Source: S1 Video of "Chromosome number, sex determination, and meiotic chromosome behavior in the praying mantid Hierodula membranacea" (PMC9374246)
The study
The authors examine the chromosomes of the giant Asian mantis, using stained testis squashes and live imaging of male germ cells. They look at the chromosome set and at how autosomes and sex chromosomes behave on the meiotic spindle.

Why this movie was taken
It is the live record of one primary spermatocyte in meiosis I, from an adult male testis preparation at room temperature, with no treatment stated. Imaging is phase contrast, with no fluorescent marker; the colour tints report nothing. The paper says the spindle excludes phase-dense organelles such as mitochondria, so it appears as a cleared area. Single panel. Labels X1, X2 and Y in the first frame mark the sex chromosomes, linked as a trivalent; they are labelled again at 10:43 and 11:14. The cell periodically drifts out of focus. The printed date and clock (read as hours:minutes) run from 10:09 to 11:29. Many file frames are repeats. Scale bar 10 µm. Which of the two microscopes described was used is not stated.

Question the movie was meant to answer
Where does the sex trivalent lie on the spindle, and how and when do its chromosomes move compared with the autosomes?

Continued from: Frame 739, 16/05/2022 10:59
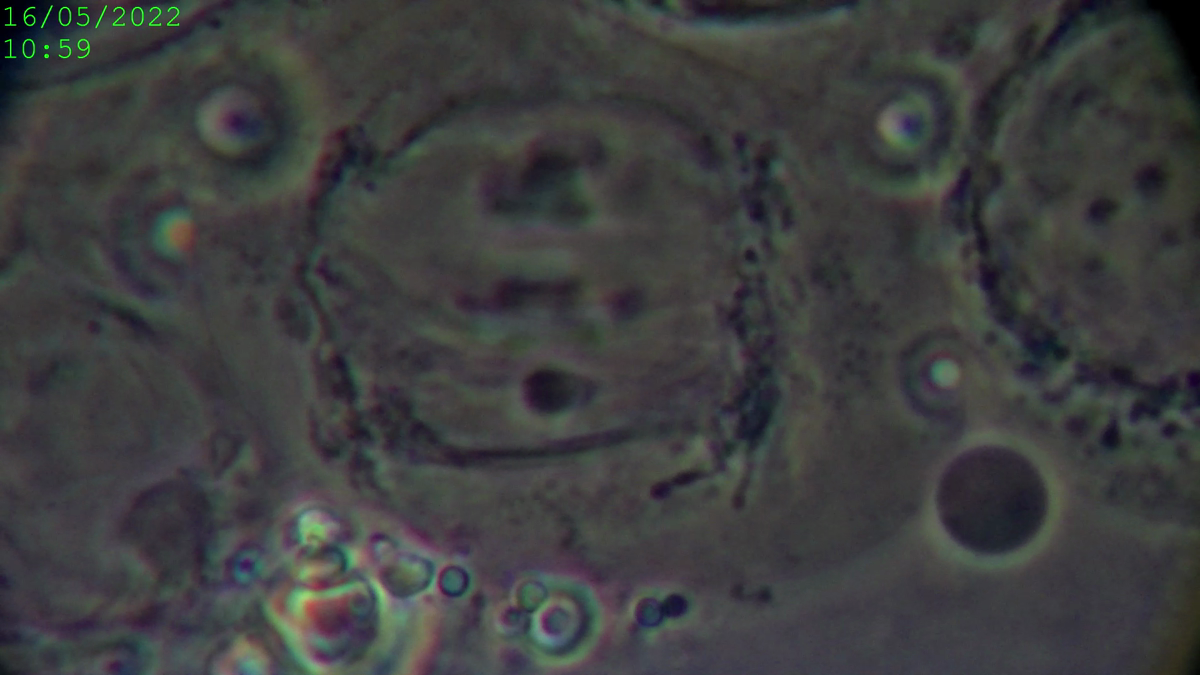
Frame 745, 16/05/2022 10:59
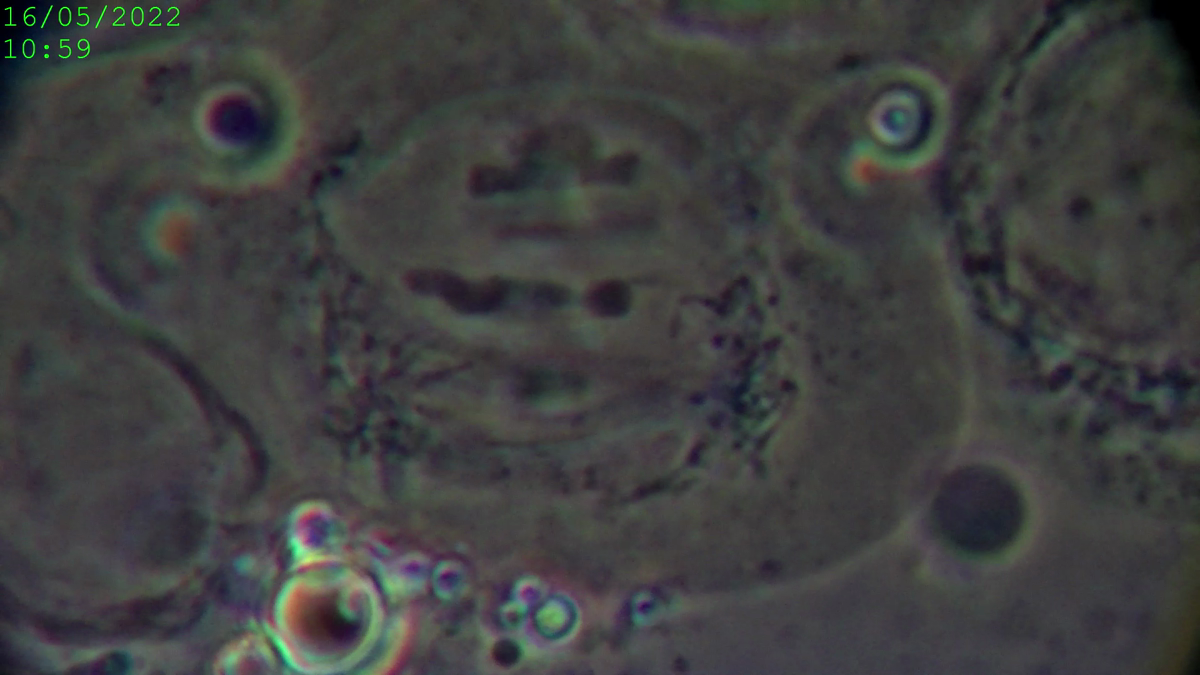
The spindle still holds the sex trivalent across the equator at 50 minutes, and nothing separates within this clock minute; a jump in focus simply reveals the complex better. The dense, lobed X side faces one organelle cap, and a paler stretch tapers almost to the rounded Y, facing the other. The gap before Y is narrow, so a fine link is more likely than early release, though continuity is not fully resolved. The X side and Y remain about 7 µm apart. Autosomes remain at the same axial level; on one flank, dense lobes lie toward opposite poles beside slender axial rods that nearly meet at the equator, as expected of bivalents under tension, although overlap prevents firm pairing.

The trivalent and the slender rods both lie about 10° round from their 10:43 direction, so the spindle has gone on turning, roughly 25° since 10:09, while still holding every chromosome in view in balance.

The caps now appear as tangled threads, some running inward along the spindle axis, perhaps organelles following microtubules. Because the continuous bands and thick flank thread vanish with focus, the redistribution I favoured at 10:59 was probably partly a focal effect.

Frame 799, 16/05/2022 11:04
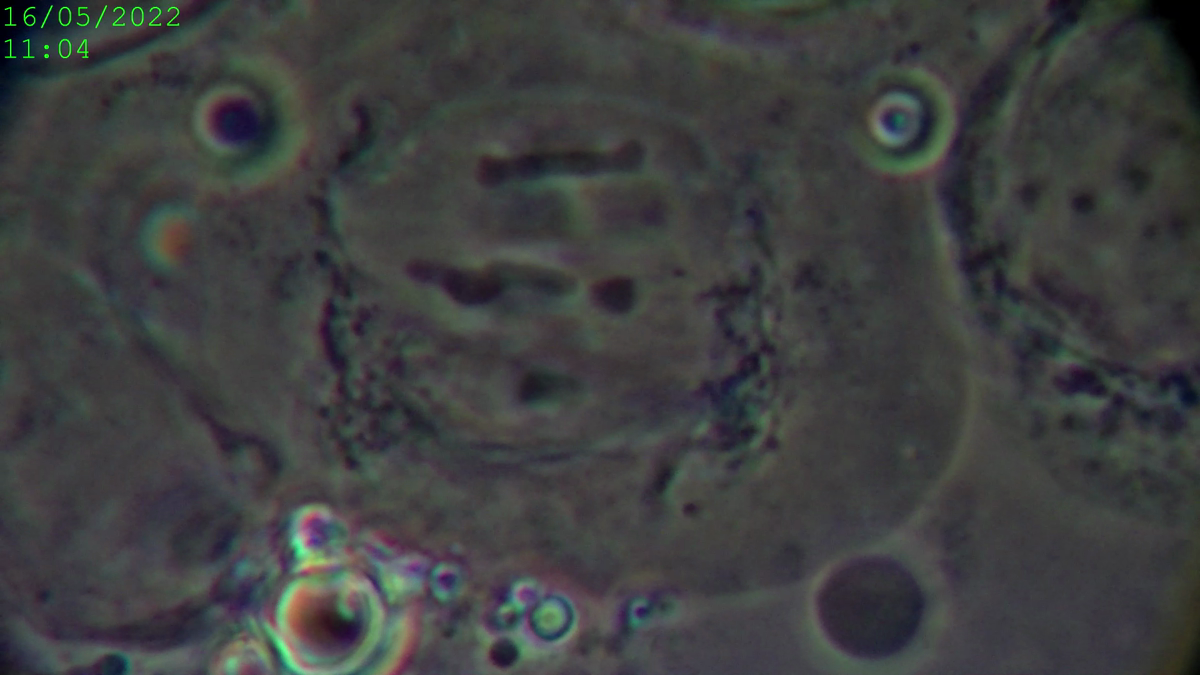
The spindle still keeps its autosomes linked 55 minutes into the record, and one bivalent now shows this directly. The dense lobes I could not pair at 10:59 resolve by about 11:02 as the knobbed ends of one continuous rod along the spindle axis. Its end-to-end length barely changes, so a gradual focus shift, not stretching, explains the clearer shape. A rod like this is expected when homologues joined by one chiasma near their ends are pulled toward opposite poles, though the chiasma itself is not resolved.

The sex trivalent also holds its place: the X side shows a slender projection and a dense lobe, perhaps parts of X1 and X2, and Y remains compact. The gap before Y looks slightly clearer and Y sits a little off the pale stretch's line, but the shift is too small to separate release from tilt or focus. Y is not clearly moving poleward, and the organelle caps are no farther apart, so anaphase has not visibly begun.

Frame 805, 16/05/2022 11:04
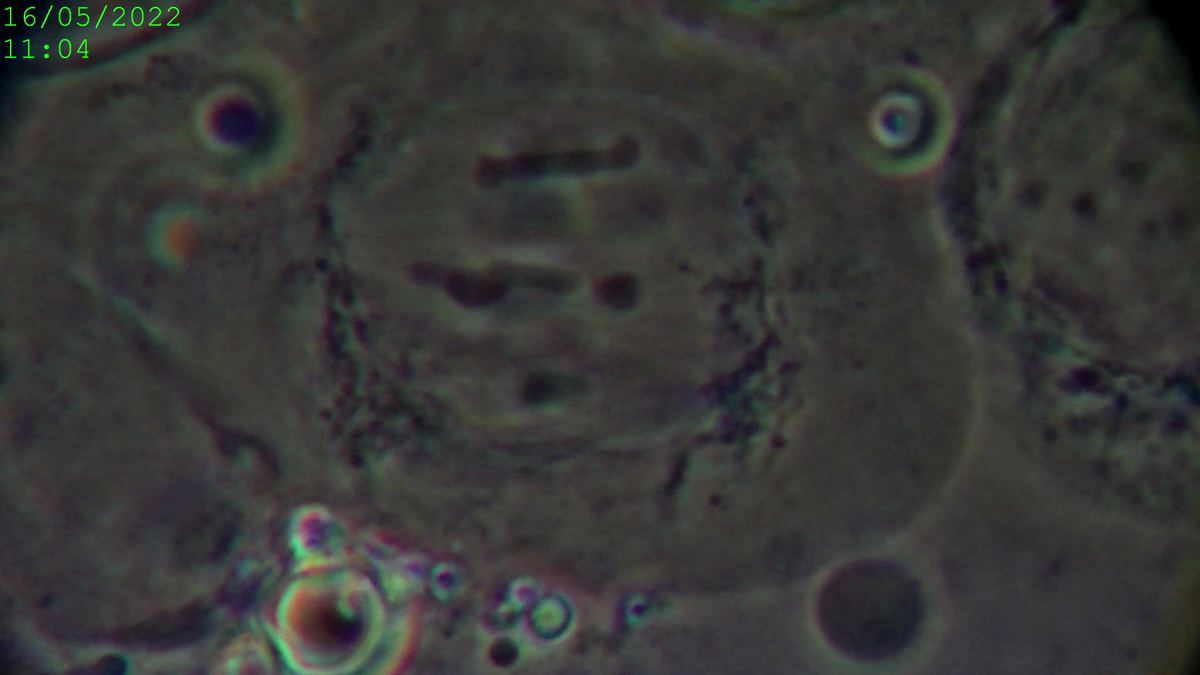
The spindle holds its chromosomes in the same balance through this clock minute, and neither the autosomes nor the sex trivalent begins to separate. The rod bivalent keeps its length and its two knobbed ends, so its homologues are still joined. The X side and Y also keep their spacing, within the small shifts that focus and drift can cause. The gap before Y is no wider, which gives no support to Y having started poleward, though a stationary Y could still have lost its link.

The organelles change a little more than the chromosomes: threads in the polar clusters and along the flank shift and soften slightly. Small organelle movements probably contribute, but a slight focus change could explain much of this. The clusters stay about equally far apart, so the spindle has not visibly elongated. So short an interval says little about when anaphase will begin.

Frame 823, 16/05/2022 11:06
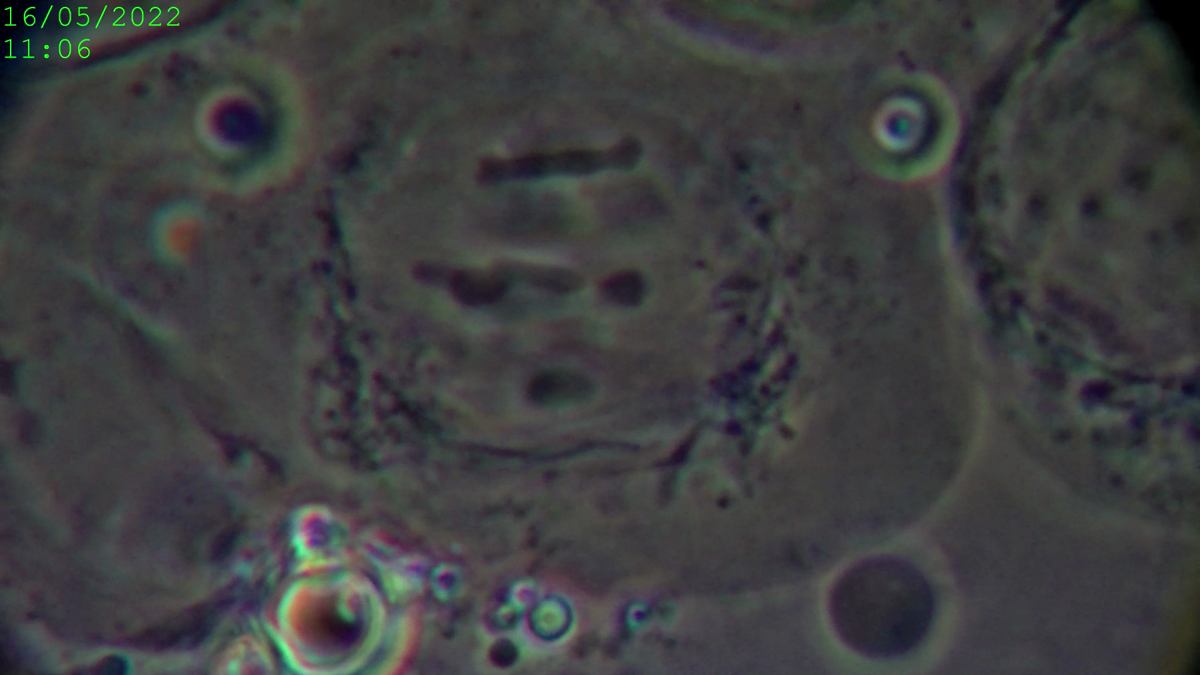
The spindle still holds every chromosome in view in metaphase balance at 57 minutes, so the wait before anaphase continues. The rod bivalent keeps its length and continuous body, which means its homologues remain joined while probably being pulled toward opposite poles. On the X side, the slender projection and dense lobe keep their places, and Y stays about as far from them as at 11:04. Y looks slightly more angular, but without net poleward movement this is better explained by focus or a small tilt than by release.

The thread along one flank gradually sharpens into a nearly continuous dark strand linking the two polar organelle clusters. Its return strengthens the case for a persistent organelle sheath that fades as focus changes, rather than one that forms and disperses, though small organelle movements may contribute. The clusters stay about equally far apart, so the spindle shows no elongation.

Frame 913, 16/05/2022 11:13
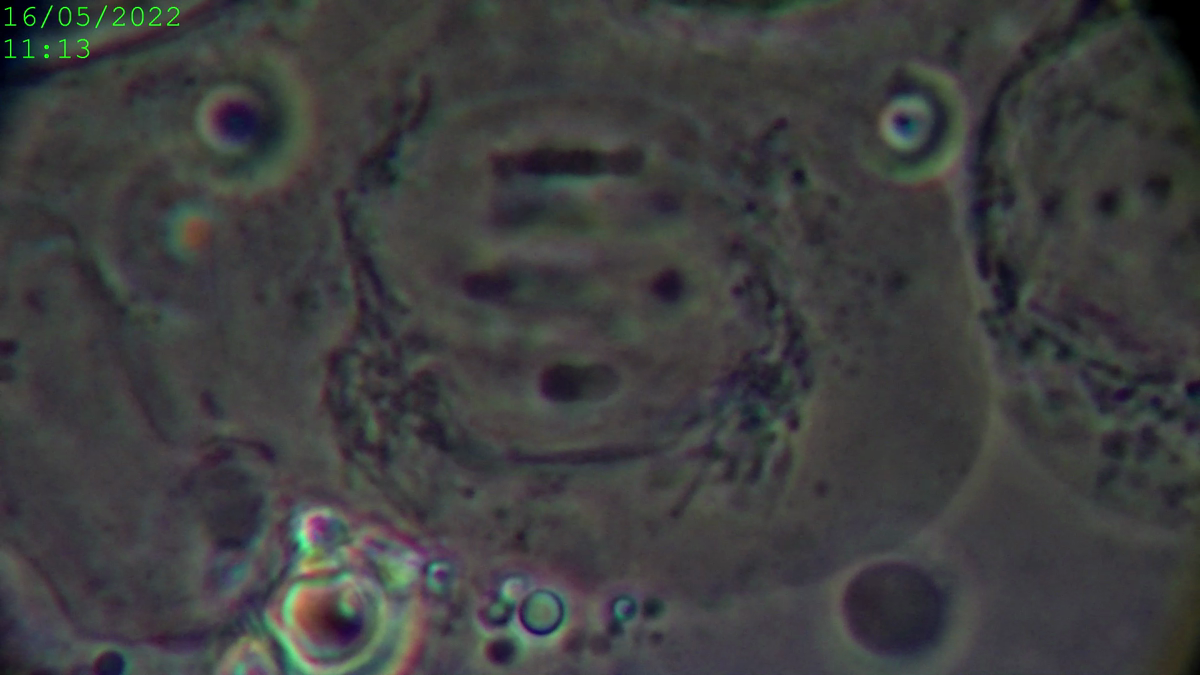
The sex trivalent now appears to be parting ahead of the bivalents in focus: Y creeps toward its pole while the X side stays put. From about 11:08, Y's distance from the dense X lobe grows steadily, from just under 8 to nearly 10 µm, or about 0.4 µm per minute, and Y nears its organelle cluster. Cell drift cannot explain this, because the rod bivalent barely shifts and does not lengthen, and the bivalent with dense and pale halves stays whole on the other flank, so both still hold their homologues together.

Slow, one-way movement fits release or stretching of the X–Y link, with Y drawn poleward by its kinetochore fibre. Focus softens the X side and hides its slender projection, so I cannot tell whether a fine link persists, and tilt of the trivalent could contribute.

One blurred autosomal pair, between the rod and the trivalent, also seems to spread from about 11:12, though changing focus could exaggerate this. Anaphase may therefore be starting unevenly, with the sex chromosomes first and this pair a few minutes behind.

The organelle clusters are about equally far apart, so spindle elongation does not drive Y's movement.

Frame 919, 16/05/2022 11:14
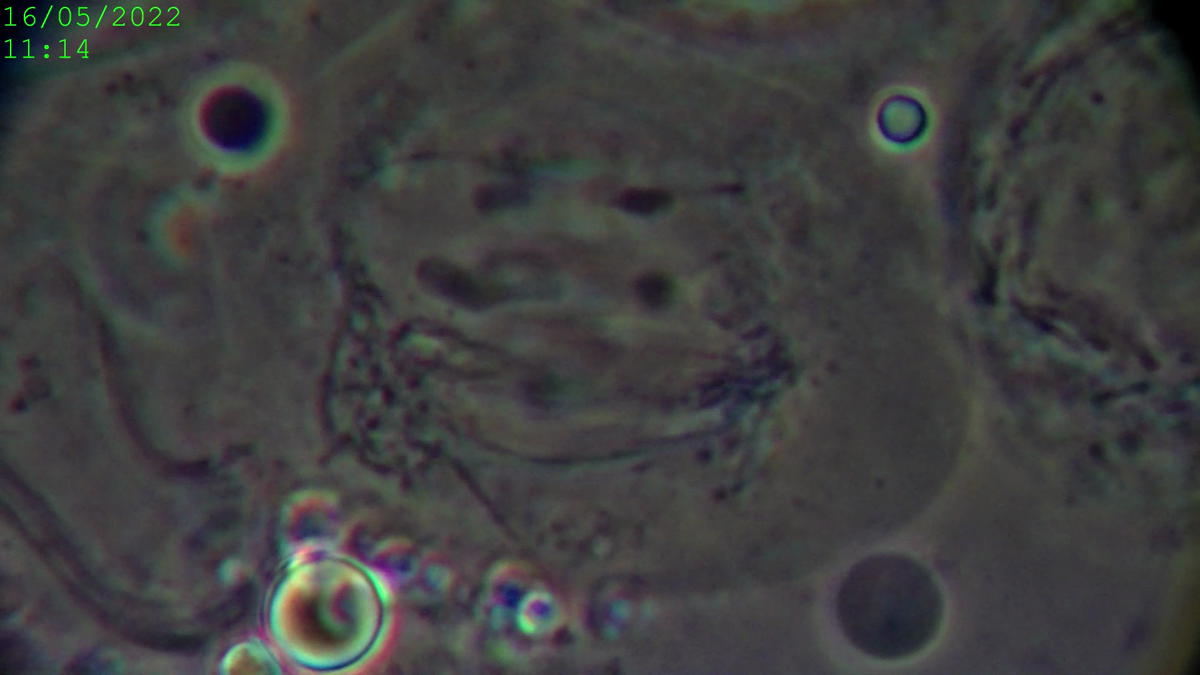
Anaphase I has begun: an autosomal pair beside the sex trivalent now shows as two separate dense bodies, and X and Y are still farther apart. A sharp change of focus means most of the new pattern is not movement, but it brings this pair into focus. About 5 µm of clear space divides its halves, whereas at 10:59 slender strands at this place nearly met. Their spacing matches the blurred bodies at 11:13, so the spread suspected there was probably real and the pair had already parted.

The X side now shows as an elongated dense lobe near its organelle cluster, with paler strands trailing toward the equator. These are probably arms of X1 and X2, pulled kinetochore-first while their ends lag. Y remains compact, about 10 µm from the dense lobe, against less than 8 µm in metaphase. A fine link could still lie out of plane, and Y itself is no closer to its pole than at 11:13.

The rod bivalent has left focus, so whether it has parted cannot be seen. Thread-like organelles line the spindle at this level, and their polar clusters are no farther apart.

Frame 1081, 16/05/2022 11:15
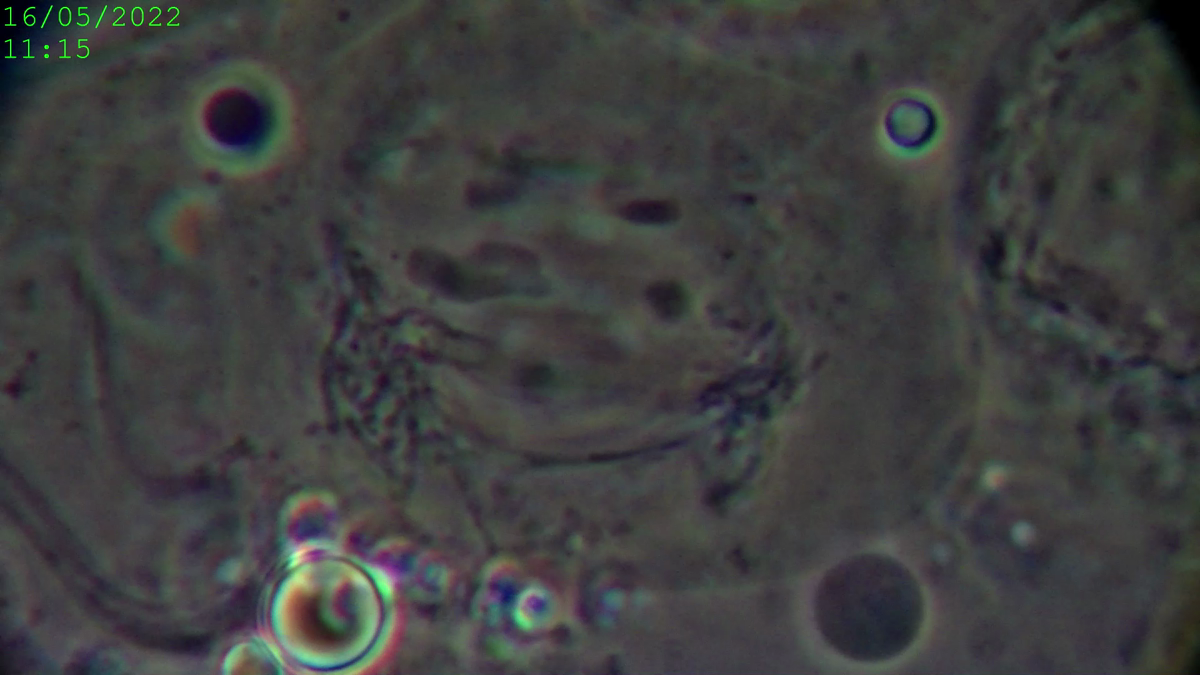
The sex chromosomes are now parting, X1 and X2 toward one pole and Y toward the other, and an autosomal pair parts with them. The authors' labels confirm the trivalent: X2 is the dense lobe, X1 the paler strand beside it, and Y the compact body. By 11:15 the distance from the X side to Y has grown by about a tenth, with both sides moving, and the clear gap before Y is wider. The X–Y link has therefore probably been released. X arms trail toward the equator, as expected when kinetochores lead.

The two dense bodies nearby also spread apart by a similar fraction. If they are homologues, as their matching sizes and opposite movements suggest, this bivalent and the trivalent are now in anaphase together, whatever small lead Y had at first. A slight focus change makes small distances uncertain, but opposite movements argue against simple drift.

The organelle clusters show no clear increase in separation, favouring poleward movement, probably by shortening kinetochore fibres, over spindle elongation.

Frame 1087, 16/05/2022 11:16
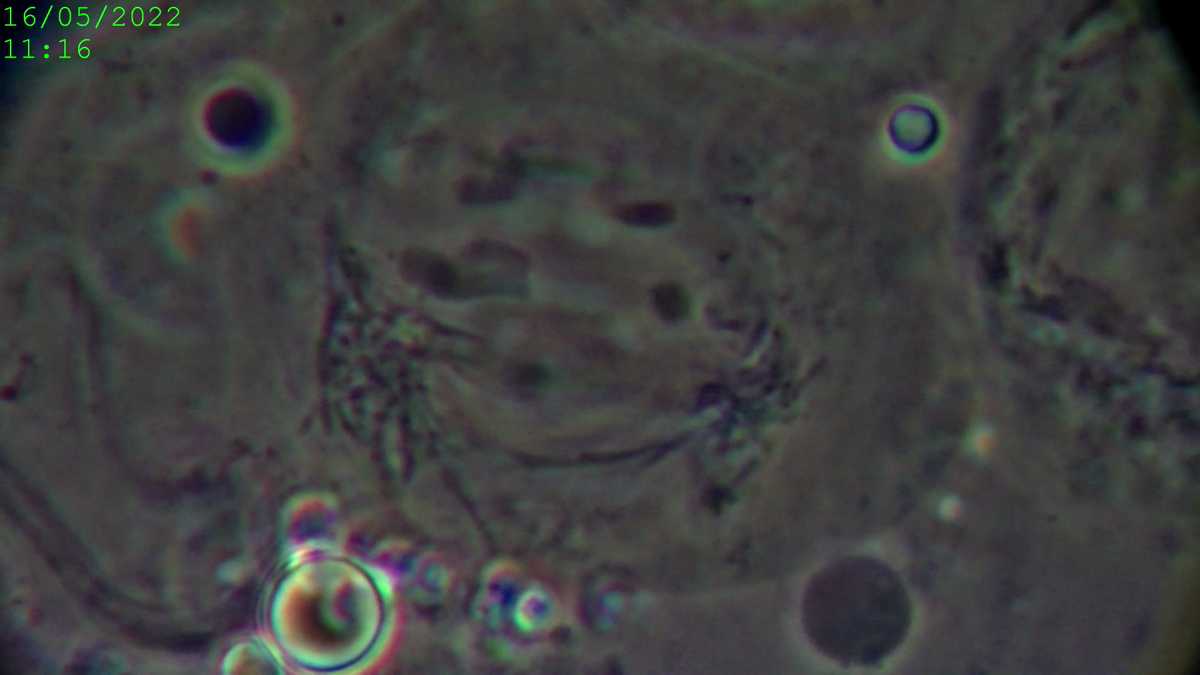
X1 and X2 keep moving toward one pole and Y edges toward the other, so the parting of the sex trivalent continues. The clear gap before Y widens by roughly a fifth within about a minute, mostly because the paler X1 strand's trailing end withdraws from the equator. The dense X2 lobe moves poleward less, and Y only slightly. The strand also looks a little shorter, so its trailing arm may be recoiling or catching up with its kinetochore once the link to Y is gone. A small focus change could trim its faint end, though, so true shortening is uncertain. No bridge to Y is visible, which further favours release.

The two presumed autosomal homologues gain very little separation, perhaps none beyond focus and drift. Autosomal anaphase therefore still fits, but this interval adds little evidence of its timing relative to the sex chromosomes. The organelle clusters stay about equally far apart, so chromosome-to-pole movement remains the better explanation than spindle elongation.

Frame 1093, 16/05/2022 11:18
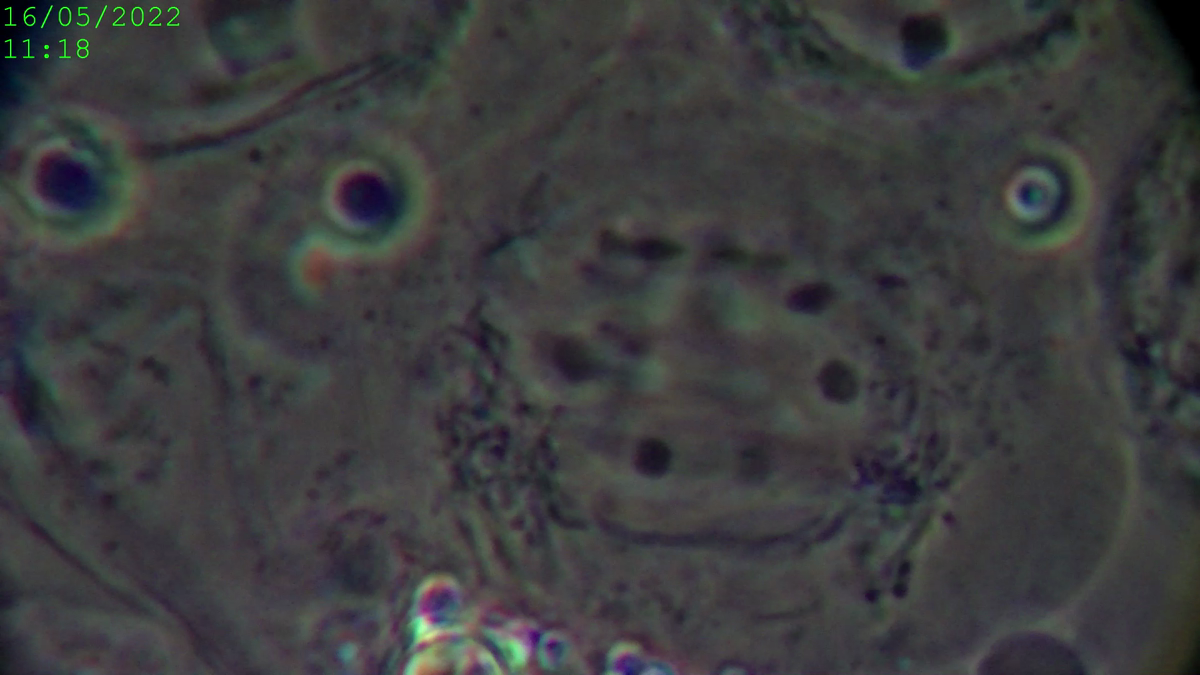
Anaphase I now involves the sex chromosomes and at least three autosomal pairs. The whole field and the focus shift, but relative spacing survives that. The distance from X2 to Y grows by about a sixth, to roughly 14 µm, and the clear gap between X1's trailing end and Y widens by roughly a third. Y gains most of this ground and now lies beside its organelle cluster, while X2 shows little clear poleward progress. That reverses the lead the X side had at 11:16, so the two sides probably advance unevenly.

The pair already parting also spreads by roughly a quarter. The one on Y's side advances with Y, but its blurred partner makes the figure uncertain.

Two pairs of bodies, each with centres about 5 µm apart, flank the sex chromosomes near the equator. Their places match the rod bivalent and the bivalent with dense and pale halves, both whole at 11:13. The rod is now two pieces with a clear gap, and its overall span has grown from about 8 to nearly 10 µm, so its homologues have released within the past five minutes. These two bivalents therefore part later than the trivalent, which was already widening while they stayed joined. The organelle clusters are barely farther apart, so kinetochore-fibre shortening remains the likely main driver.

